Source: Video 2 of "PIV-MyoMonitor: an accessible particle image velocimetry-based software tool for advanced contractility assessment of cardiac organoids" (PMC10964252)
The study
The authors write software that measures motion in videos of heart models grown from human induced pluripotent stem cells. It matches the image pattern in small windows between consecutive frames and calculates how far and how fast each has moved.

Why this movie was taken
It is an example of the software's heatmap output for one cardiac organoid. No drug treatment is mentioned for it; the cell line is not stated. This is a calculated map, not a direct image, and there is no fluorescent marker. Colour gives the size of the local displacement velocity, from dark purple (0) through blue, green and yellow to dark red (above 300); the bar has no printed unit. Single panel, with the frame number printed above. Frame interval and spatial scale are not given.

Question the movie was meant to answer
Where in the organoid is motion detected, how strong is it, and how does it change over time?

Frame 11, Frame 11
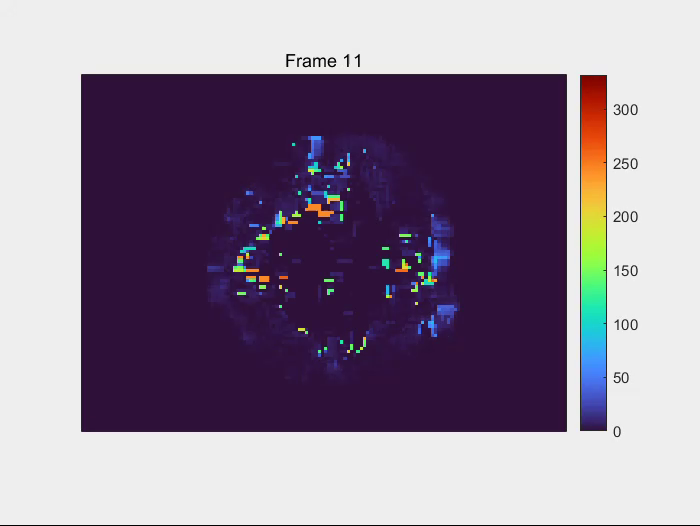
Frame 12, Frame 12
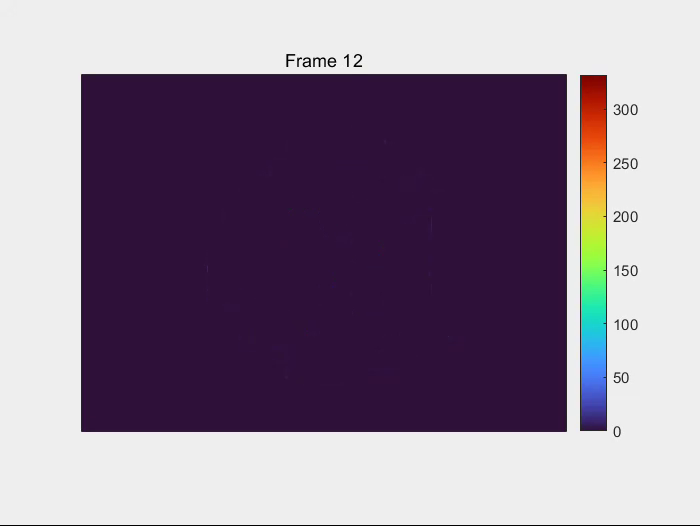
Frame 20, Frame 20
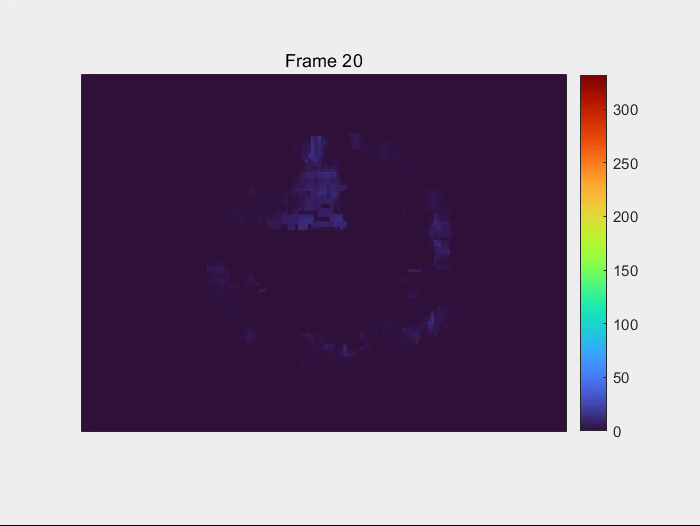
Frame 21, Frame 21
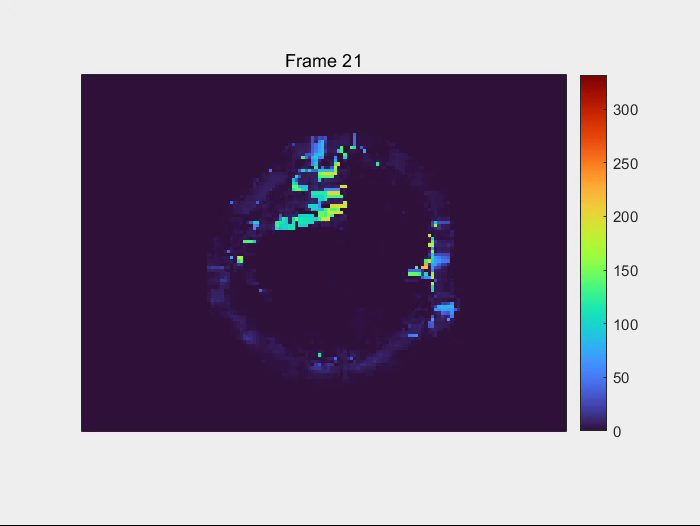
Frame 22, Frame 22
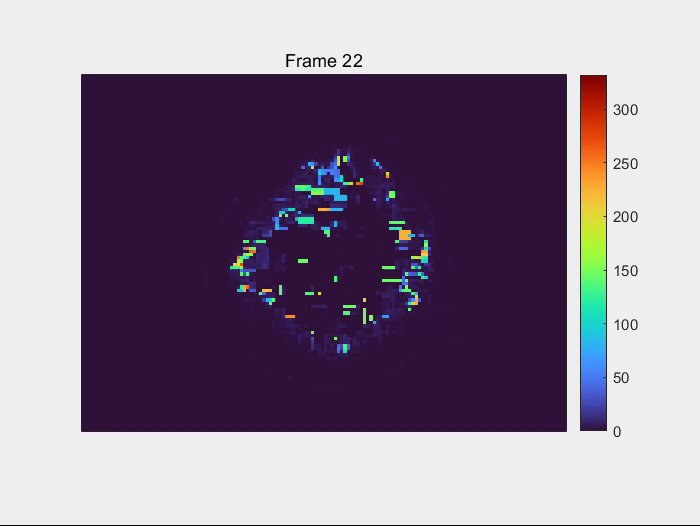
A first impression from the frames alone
Core speed bursts recur exactly every 11 frames, a different clock from the roughly 11.5-frame beat. The frames show widespread interior values of about 100 to 250 at frames 11, 22 and 33, with no comparable core-wide scatter in the other frames on the sheets. Earlier notes put contraction onsets at frames 9, 20 and about 32 to 33, and an edge cycle of 23 frames per two beats. The bursts therefore fall at different beat phases: late shortening with recoil (11), near-stationary peak (22) and upstroke (33). A core contraction should keep its phase with the rim. A video keyframe every 11 frames would drift in this way, and the notes already report a compression change at all three frames. This is inference from three events. If right, a file clock close to the beat rate makes a false contraction peak, including the tallest one in the software's trace.

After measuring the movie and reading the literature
Video-file refreshes mimic contraction in organoid cores
The sudden 'motion' in the dark middle of this heart organoid falls on all three moments when the whole video picture, even the empty dish, is redrawn, so the software most likely mistakes a file refresh for part of the heartbeat.

First, the limit: the original file's frame types could not be read, and uncompressed images were not available. What follows shows a periodic refresh of the picture; that it is a codec keyframe is inference.

A dense heart organoid is almost opaque, so its interior offers little to track. In this heatmap the interior nevertheless fills with scattered fast patches at frames 11, 22 and 33: 30, 47 and 68 patches, against at most 16 at 21, 23 and 34. The first reader overstated one point: 21 and 34 also carry core signal, as coherent streaks that no refresh explains.

The rim tells a different story. It is fastest at 23 and nearly still at 22, when the core is bright. At 11 and 33, however, rim and core move together, so timing alone would not settle the matter.

The bright-field versions do. At 3 of 3 burst pairs the motionless dish also changes more than at any other pair, in 2 of 2 renders. The core keeps one texture for 11 frames and then switches: four blocks without overlap in distance, while the rim follows the beat.

Two tests separate refresh from contraction. Six of six resting pairs taken across a boundary give false displacement in 32-42% of core windows, as the bursts do; ten of ten pairs inside a block, including rest to contraction, give 0-8% (smaller windows than the authors used, on re-encoded images). A synthetic organoid with a still core jumps at 11, 22 and 33 in three of three encoders with a keyframe every 11 frames, not with a long group or lossless coding. The h264 runs also leaked some beat-timed change into the core, which may explain streaks such as those at 21 and 34 (untested).

The refresh repeats in 4 of 4 bright-field movies from 3 organoids, every 11, 9 and 9 frames; in Video14 the margin is narrow and core change is partly beat-driven. The one other heatmap opened shows core-dominant bursts at 3 of its 5 refreshes.

Consequence for this clip: three refresh frames hold 66% of the summed signal, part of it real. Frame 33 is the tallest peak, is captioned maximum contraction, and was used to choose the analysis window. By rim motion alone frame 23 is larger, though a near-duplicate before 33 also affects its height. The beat is real; the peak heights are unsafe. Video14's maximum is off its clock.

The source, the only paper opened, blames core noise on darkness. Darkness plausibly makes the core vulnerable; the refresh sets the timing. Five abstract-level searches found no such report. This is an artefact with methodological value.

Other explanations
A. True core contraction. FOR: 2 of 3 bursts (11, 33) coincide with rim motion. AGAINST: at 22 the rim is nearly still (change 2.4 against 15.8 and 22.5 in neighbouring pairs); the dish jumps at all three; rest-to-rest pairs reproduce the burst (6 of 6); in the second organoid the core is active at 9 and 18 with a quiet rim (12.0/16.4% against 3.6/4.6%). About 1% for the scatter; a real component at 33 is not excluded.
B. Random low-contrast correlation noise, the paper's account. FOR: low contrast is a likely precondition. AGAINST as a full account: it does not predict the timing, and the core is almost frozen between refreshes (median change 0.001). About 2% as sole cause.
C. Lamp flicker, stage jolt or camera hiccup. FOR: global and periodic. AGAINST: the new core texture persists to the next boundary, unlike a flash. Coherent shift of the dish was not measured, so a jolt is not tested directly. About 1-2%.
D. Keyframes of the supplementary MP4 only. FOR: the images are re-encoded, and the graph-title area also changed at 11 and 22 (0.77, 0.50), perhaps from the nearby cursor. AGAINST: the heatmap was computed before that step; blank margins do not change; the period differs among clips. About 1%.
E. Near-duplicate source frames (pairs 24-25, 26-27, 32-33, 35-36 almost unchanged). They are not spaced by 11, but 32-33 may enlarge the real step at 33, so frame 33's height is not wholly an encoder effect.

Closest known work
Nearest and only paper opened: PMC10964252 (source). Same: false core motion in dark organoids is recognised. Left as new: its timing by a file-wide refresh and its overlap with the peak used for tuning. Not opened, seen only as search openings: PMC10799933 (software comparison on cells and cardioids), PMC5583397 (optical-flow contractility), PMC8512397 (perceivable coding artefacts in general), PMC13667622 (its opening lists compression among distortions of remote pulse signals). Five title/abstract searches showed no report of keyframe-timed false contraction; that is a weak negative. Keyframe refresh itself is established codec knowledge.

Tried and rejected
First colour inversion used wrong plot and bar geometry; discarded and redone in a check. Organoid area by threshold was too affected by blur to phase the beat. Rejected: 'no other core activity' (21 and 34 have streaks); 'every core change is a refresh' (Video4 pair 44 and Video14 pairs 29, 40, 50 are beat-driven); 'every tallest peak is a refresh' (Video14's plotted maximum is near frame 50 by eye). Not run: frame-type reading (only decoded PNGs), PIV at the authors' setting on originals, PIV on the simulated clips, dish-shift test for a stage jolt, Figure 5 clips.

